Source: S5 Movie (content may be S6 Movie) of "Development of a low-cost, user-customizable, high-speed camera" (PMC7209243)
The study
The authors built a low-cost, standalone monochrome high-speed camera and tested it on several tasks, including microscope recording of adult nematodes (Caenorhabditis elegans).

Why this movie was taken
It is one of several worm recordings made to try out the camera. Which recording it is remains unsure. By file order it is S5, captioned as a locomotion phenotype, filmed at 211 fps, with no strain given. But the dark field with glowing bodies fits S6 better: transgenic worms carrying the hsp-4p::GFP reporter, in liquid medium, filmed at 100 fps with 8x analog gain. If so, grey brightness reports GFP fluorescence. Single panel, greyscale, no printed clock or scale bar; adults are about 1 mm long. Both movies are slowed to 30 fps for playback, and in this file only about half of the 814 frames are distinct. The paper does not identify any structures in these frames.

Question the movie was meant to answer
What can this camera record of worms at a high frame rate, in terms of their movement, their signal and the image quality?

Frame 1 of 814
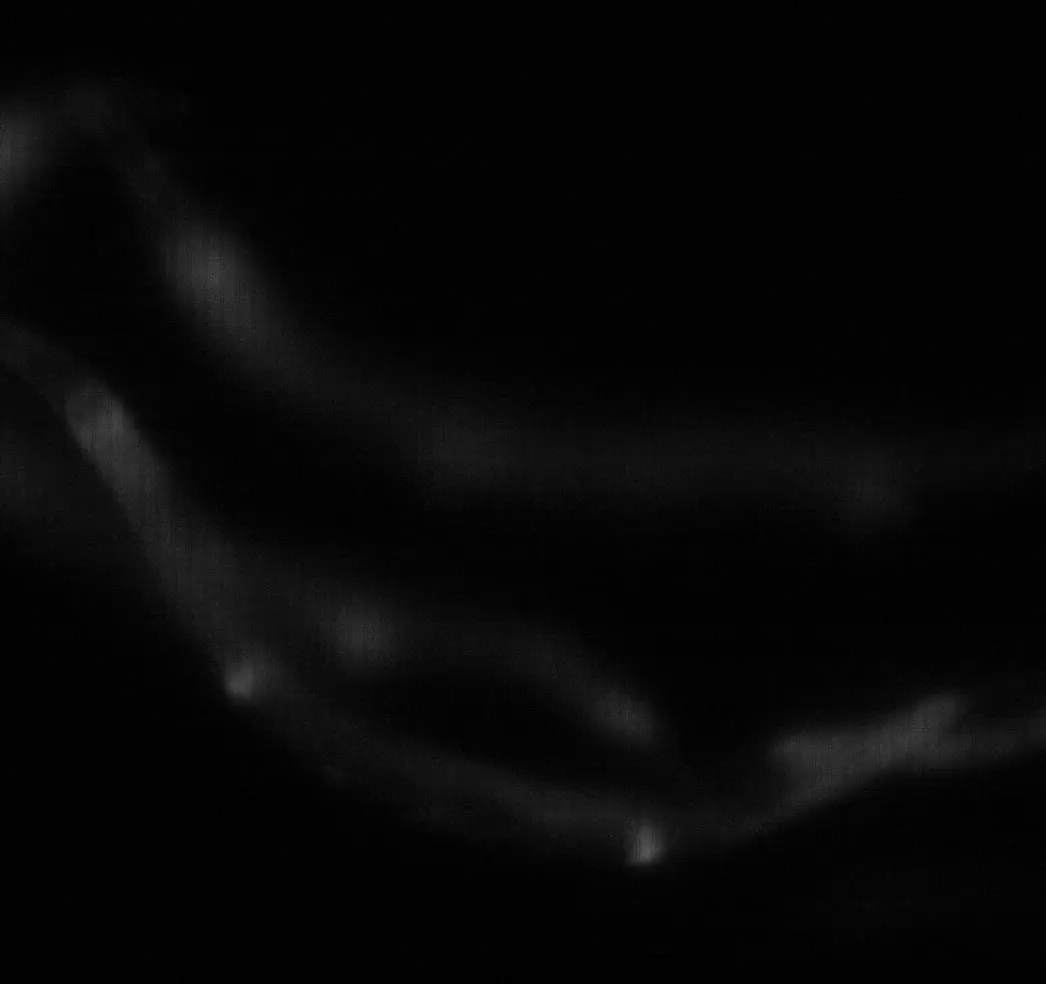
These are adult C. elegans, several lying across or over one another, each a tube of body-wall muscle and cuticle around a gut and gonad. In this species, motor neurons contract dorsal muscle while relaxing ventral muscle, then reverse; pressurised body fluid and elastic cuticle turn that alternation into bending waves, at roughly two cycles per second when adults swim. A camera running at 100 fps or more should sample each stroke dozens of times.

If this is the hsp-4p::GFP recording, the glow reports transcription from the promoter of hsp-4, which encodes a BiP chaperone of the endoplasmic reticulum. Misfolded protein there activates IRE-1 and XBP-1, which raise hsp-4 expression. GFP builds up and decays over hours, so rapid flicker would reflect movement or focus rather than gene regulation.

The signal is now weak and uneven: bodies glow faintly along their length, with brighter elongated stretches and two compact spots along the lower body outlines. The stretches may be intestine, and the spots perhaps reproductive tissue such as spermatheca or vulva, but gut autofluorescence could contribute and neither is identifiable here. The worms hold shallow curves; one frame cannot show whether they are swimming. Blurred upper bodies probably lie out of focus, so their dimness need not mean lower expression.

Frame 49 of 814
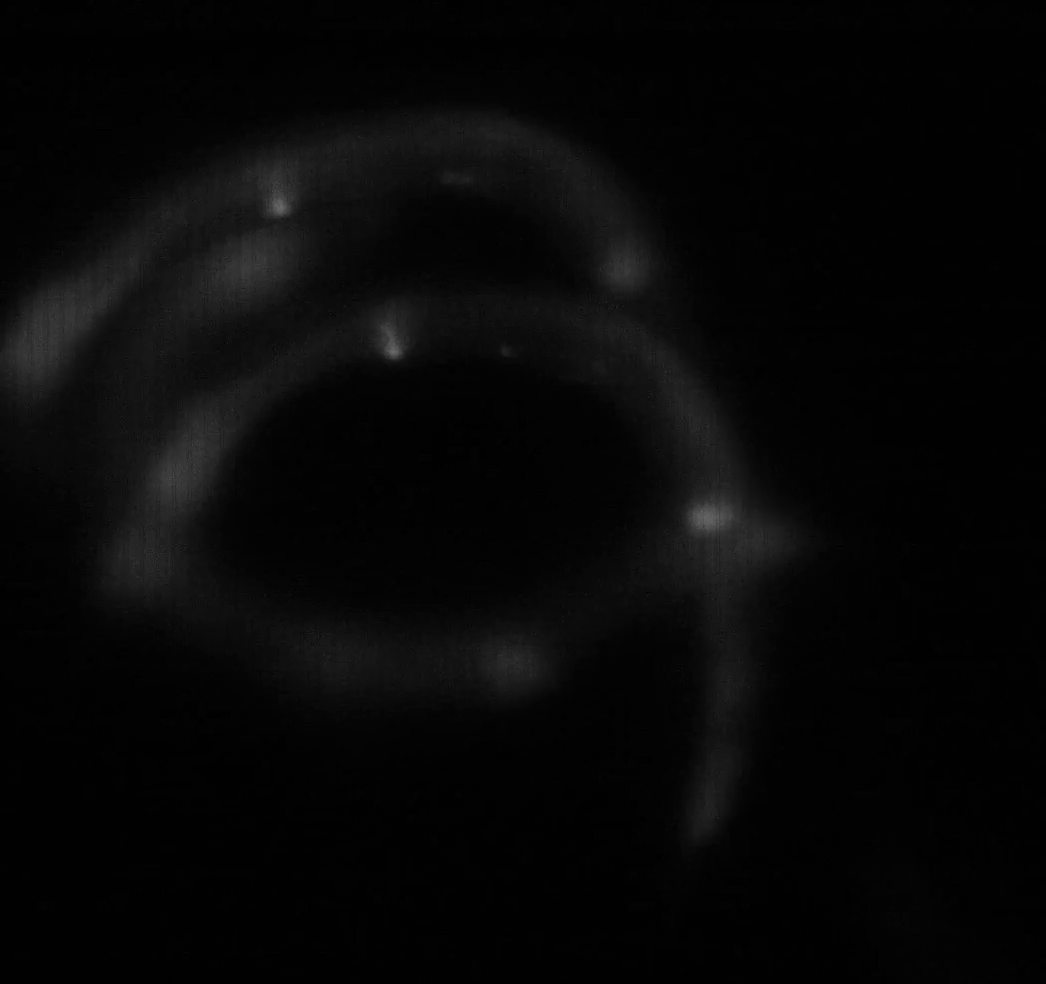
The in-focus lower worm has reversed its body bend, which establishes active swimming-like undulation. Its curvature flips first near the long glowing stretch and then travels to the tapering free end, so that stretch probably lies toward the head, if the worm is swimming forward. Most of the switch is done two-thirds of the way through, and then the curve only tightens. Two compact spots stay on the same flank, which goes from the outside of the curve to the inside, so muscle on that side has presumably shortened while the opposite muscle relaxed.

The upper worm makes a similar reversal slightly later; contact or fluid forces could help keep neighbours in step. It has moved into focus, revealing a matching pair of spots, which supports my caution about its dimness. A pair in each animal, with a faint speck between, favours the two spermathecae of a hermaphrodite, the speck perhaps marking the vulva.

About 24 distinct frames would be 0.24 s at 100 fps if each distinct frame is one exposure, but twice that if the repeated frames stand in for lost ones. Times here carry that uncertainty, so they cannot yet be matched to a usual swimming stroke.

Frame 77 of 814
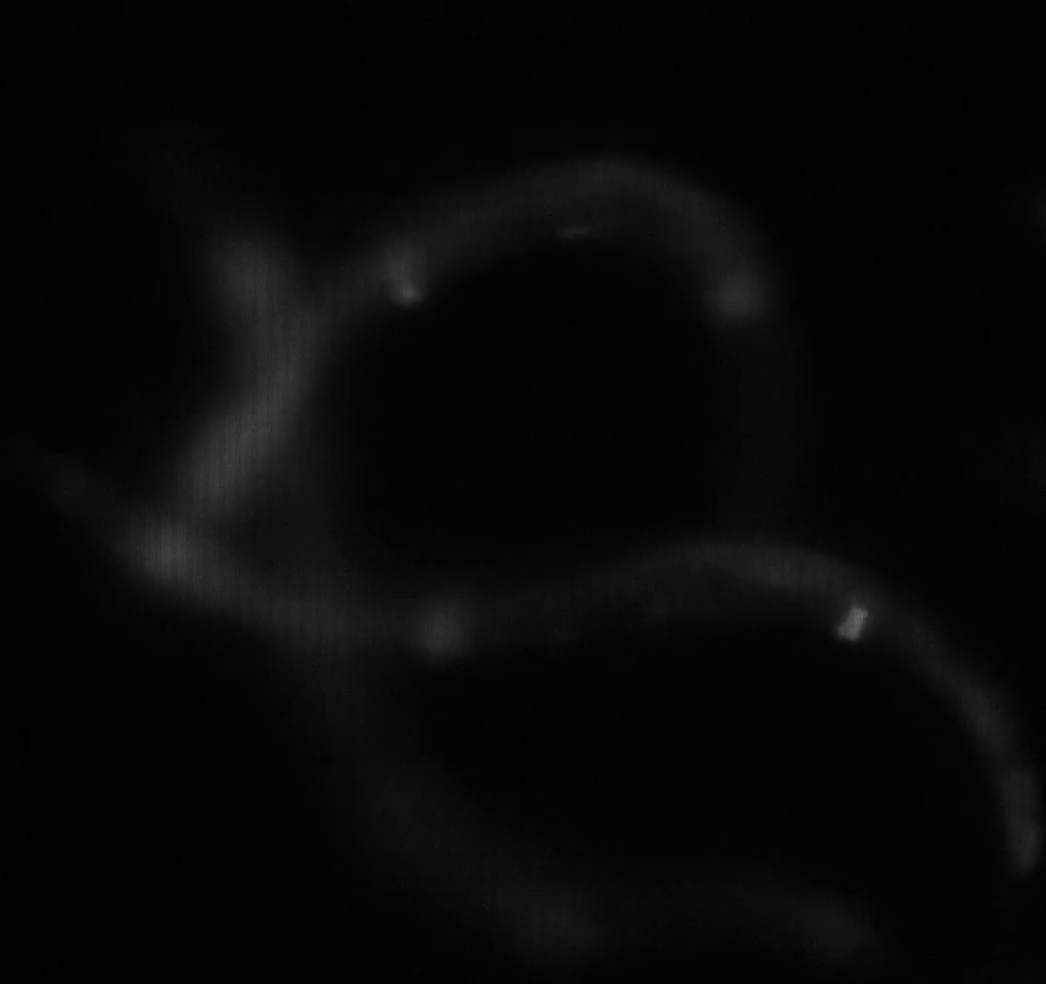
The lower worm has begun the opposite stroke at its glowing end while its tapering end still holds the old bend, so its C-shaped curve has become an S. The glowing stretch straightens first, then bends the other way, and the inflection now lies between the two spots. This second wave runs the same way as the first, supporting forward swimming with the glowing stretch toward the head. In *C. elegans*, B-type motor neurons sense bending of the body ahead and pass it backward, probably the mechanism here. Muscle on the spotted flank is presumably relaxing at the front while still shortened behind.

The upper worm keeps its arch longer; its front only begins to turn outward near the end. This growing lag weakens my suggestion that contact keeps neighbours in step. A third, blurred worm opens its curve.

The lower worm's front spot blurs as its rear spot sharpens, fitting a tilt through focus. About 14 distinct frames (0.14 s at 100 fps) is far too short for GFP expression to change.

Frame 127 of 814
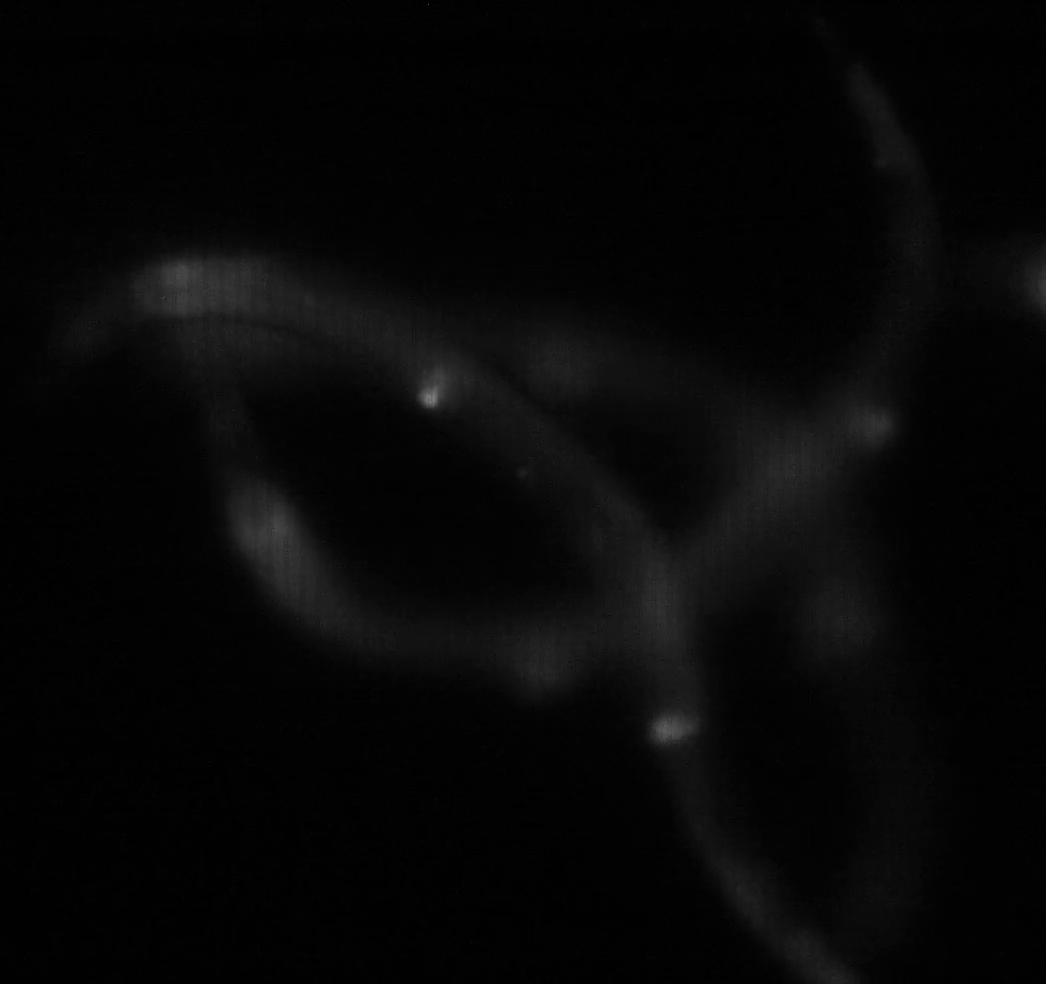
The lower worm has finished its second stroke and launched a third, again from the glowing end. Its whole body first curves away from the spotted flank; the front then straightens and arches the other way while the tail keeps the old bend, leaving the inflection near the rear spot. This mirror image of the earlier S took about 25 distinct frames. The tail is just about to turn toward the spotted flank, as it first did some 53 distinct frames ago, which makes one full cycle. That is near 0.5 s at 100 fps if each distinct frame is one exposure, or about 1 s if repeats replaced lost frames. At 211 fps the second reading would also give about 2 Hz, so the rhythm cannot tell which recording this is.

The upper worm reaches the matching curve roughly a quarter-cycle later, as expected if each animal's motor circuit keeps its own timing.

In sharper focus, the glowing stretch ends bluntly behind a dim, tapered tip, fitting anterior intestine behind the pharynx and supporting the head assignment. The lower worm's faint speck lies closer to its front spot than midway, which weakens my vulva suggestion.

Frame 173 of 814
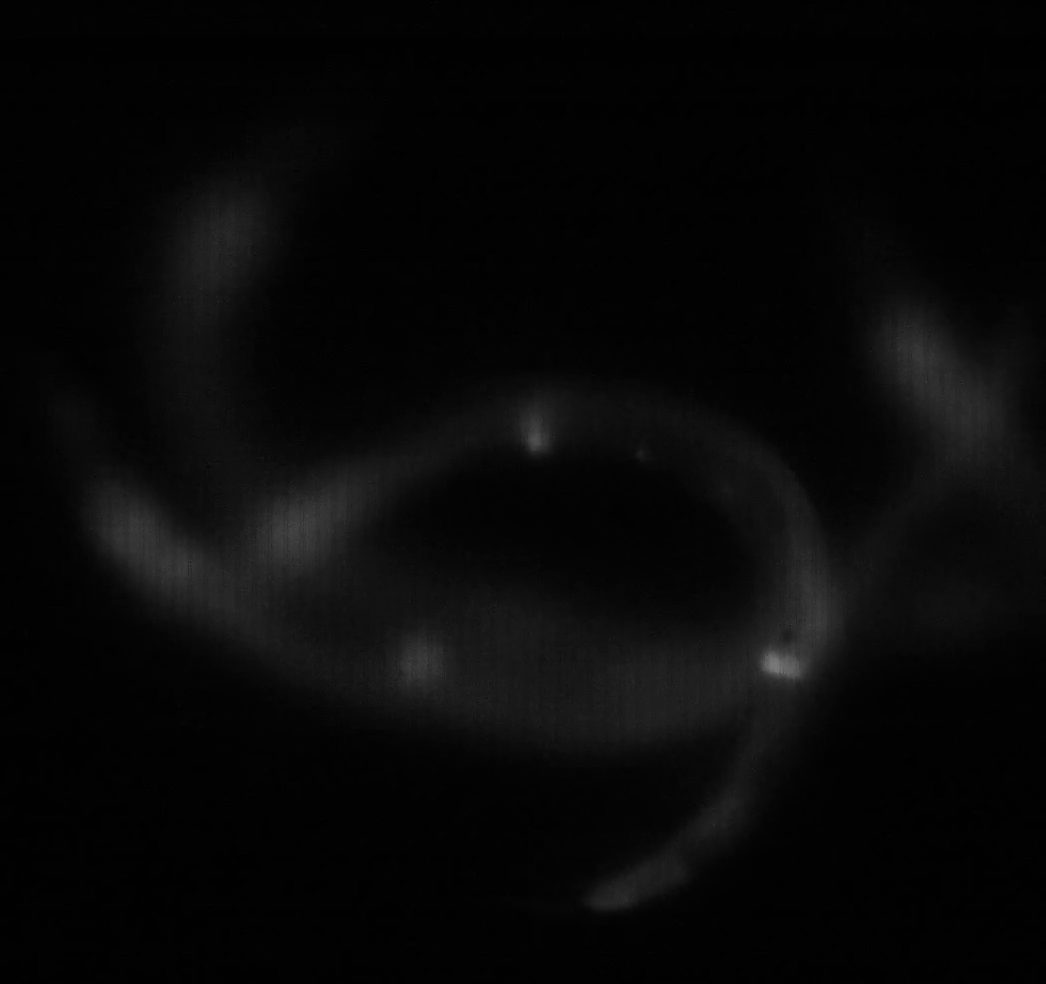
The in-focus worm, the one with the faint speck, carries its third stroke through to the tail and prepares a fourth. The bend toward its spotted flank first tightens at the front; the tail loses its old curve early in the interval, hangs straight until about a third of the way through and only then hooks the same way, closing the body into a C. The front next opens and flattens while the tail stays bent, so muscle on the spotted flank is presumably relaxing from the head backward. The front has not yet turned outward, although it has been bent toward the spotted flank for close to 30 distinct frames. That is already longer than the roughly 24 it spent bent away just before, so the two half-strokes are unequal.

The crossing worm is less regular: its front flattens, then turns back toward the same side. It may have cut a stroke short, or rolled or tilted out of focus; overlap prevents a decision. The blurred third worm reverses its arch, and another glowing body swings in beside the group. The dimming of the in-focus worm's front probably reflects loss of focus, not lost GFP.

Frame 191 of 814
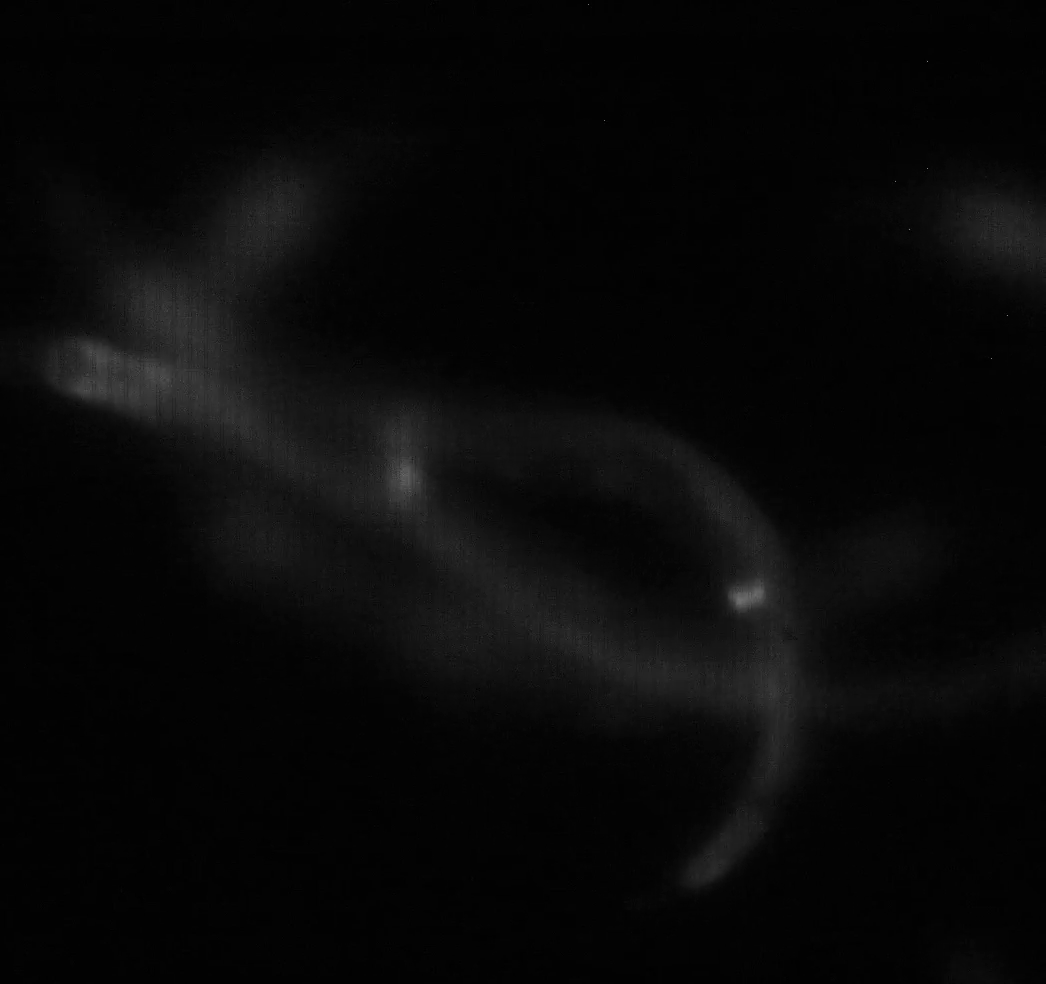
The in-focus worm carries its fourth stroke backward from the head. Its front flattens, then a blurred front end appears to turn outward while the tail stays hooked, giving an S with the bend change ahead of the rear spot. The body also shifts headward, and the tail hook is only starting to open. Spotted-flank muscle is thus probably relaxed in front but still shortened behind.

The crossing worm lifts its front and tilts into focus, mostly in the second half of this interval. Its blunt glowing end shows brighter margins around a dimmer core, perhaps intestinal cells around a lumen, which modestly supports the gut reading. Its front spot swings over its neighbour's, so the bright stack is two animals overlapping, not new GFP.

The crossing worm's rear unbends as a thin band away from the group and passes across the neighbouring glowing body. That body is a separate animal: it has its own dim tip ahead of a blunt glow, probably a head, and it lifts away as the thin tail drops.

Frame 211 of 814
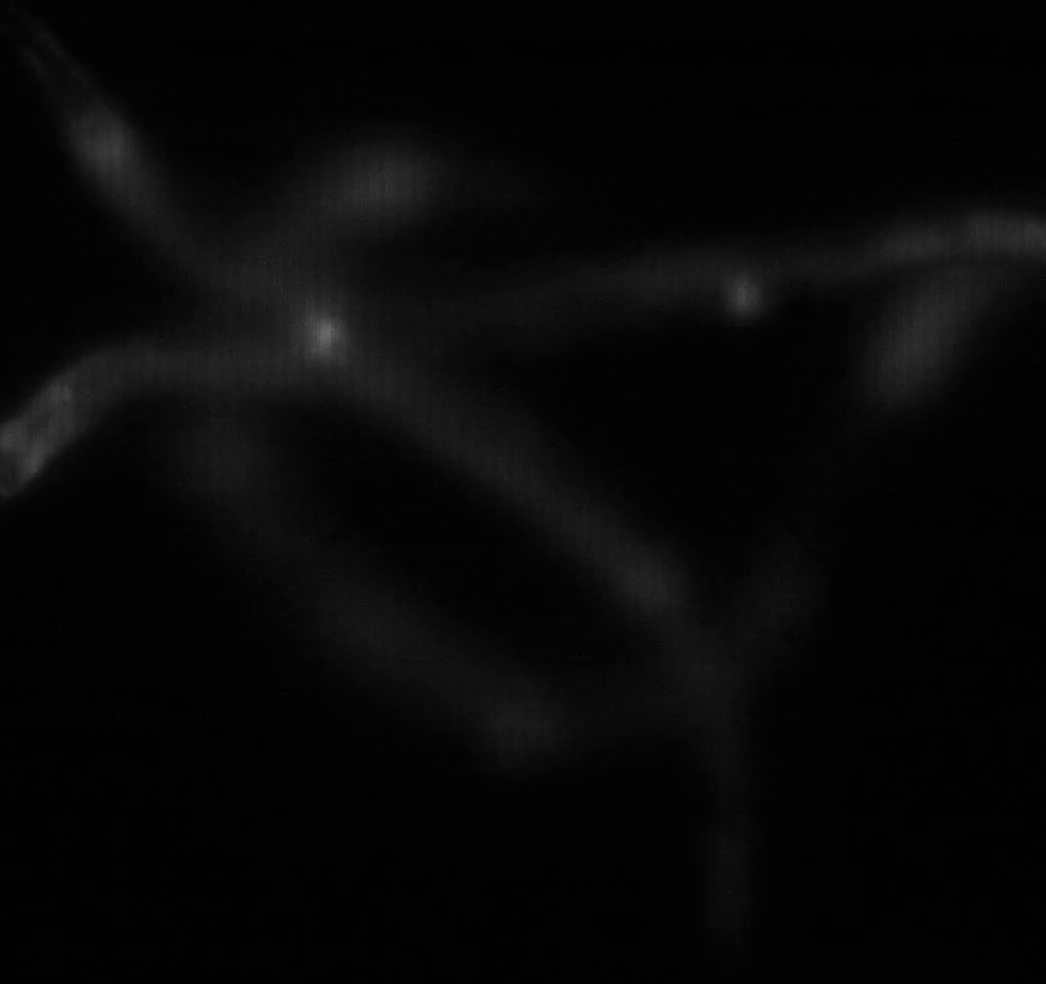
The in-focus worm's fourth stroke now reaches its tail. The hook opens slowly at first, then swings out quickly past midway and becomes straight only near the end, while the blurred front stays turned away from the spotted flank. The tail had been bent toward that flank for about 40 distinct frames, twice as long as its previous bend away. Spotted-flank muscle is presumably releasing in the rear as opposing muscle takes over. The front, if that body continues to the upper glowing end, has come into focus: a dim tapered tip lies ahead of the glow, as expected for pharynx before intestine.

The crossing worm arches its front, and its thin tail sweeps to the same side, replacing the opposite rear bend. Its glowing end keeps bright margins and a patchy core, consistent with intestinal cells. The stacked spots merge as the bodies slide, so their brightness is still overlap.

The neighbouring glow moves independently of all three. The faint stub pointing toward it from behind the crossing worm is probably the blurred third worm's tail. The interval spans only about 0.1 s at 100 fps.

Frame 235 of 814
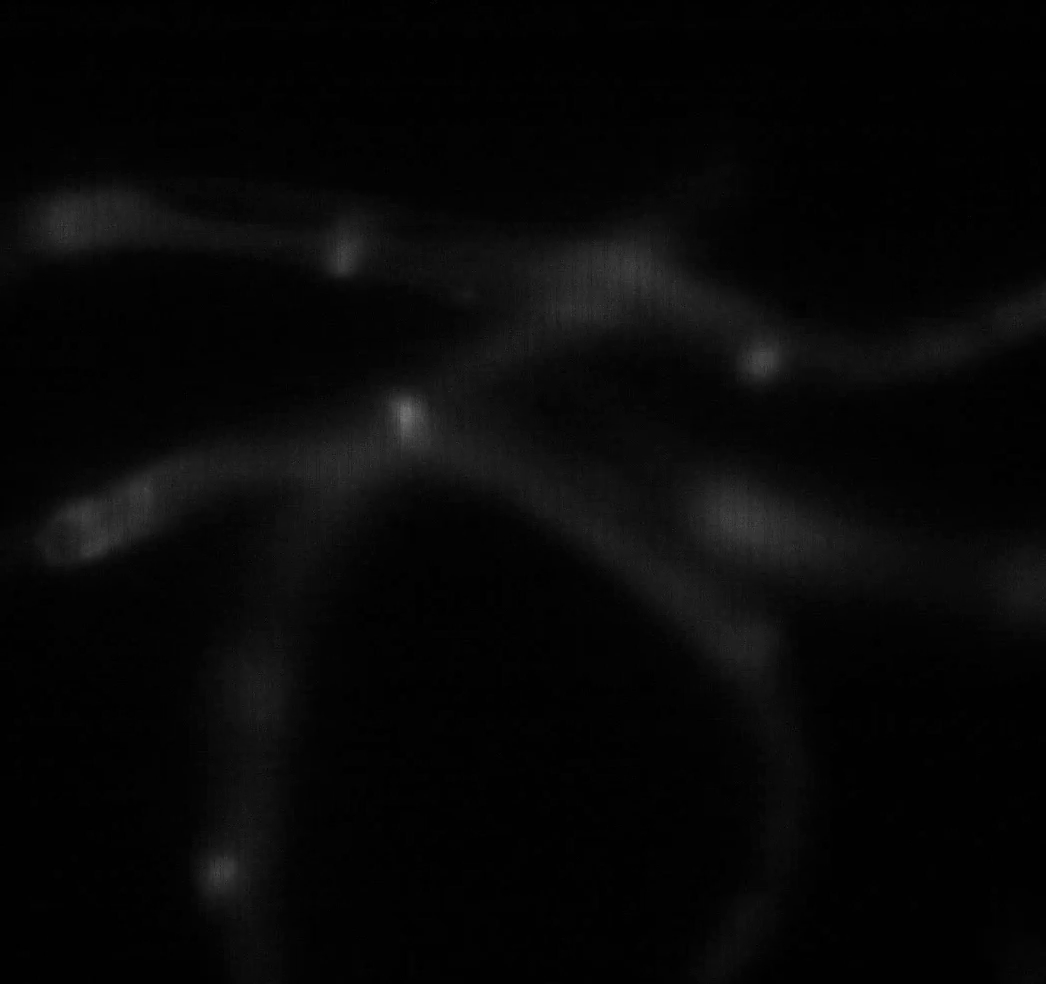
The in-focus worm finishes its fourth stroke and starts a fifth. Its tail first sweeps away from the spotted flank; the head then swings back slowly and, past midway, faster, arching the front the other way while the rear keeps the old bend. Muscle on the spotted flank is presumably shortening again in front. The head's outward turn lasted some 22 distinct frames, close to its earlier outward turn of about 24, while the inward one between them lasted clearly longer. The circuit is thus repeating a lopsided rhythm rather than reversing at even intervals.

As the bodies separate, the stacked spot splits into two, one per animal, confirming overlap. The faint speck reappears behind the front spot, tying this body to the upper glowing head.

The crossing worm's sharp front bend relaxes while its tail curls further to the same side, as a backward-travelling wave predicts. The blurred third worm's rear swings outward late, and its rear spot sharpens as it nears focus. The neighbouring glow's body trails off away from the group, so it is a fourth animal.

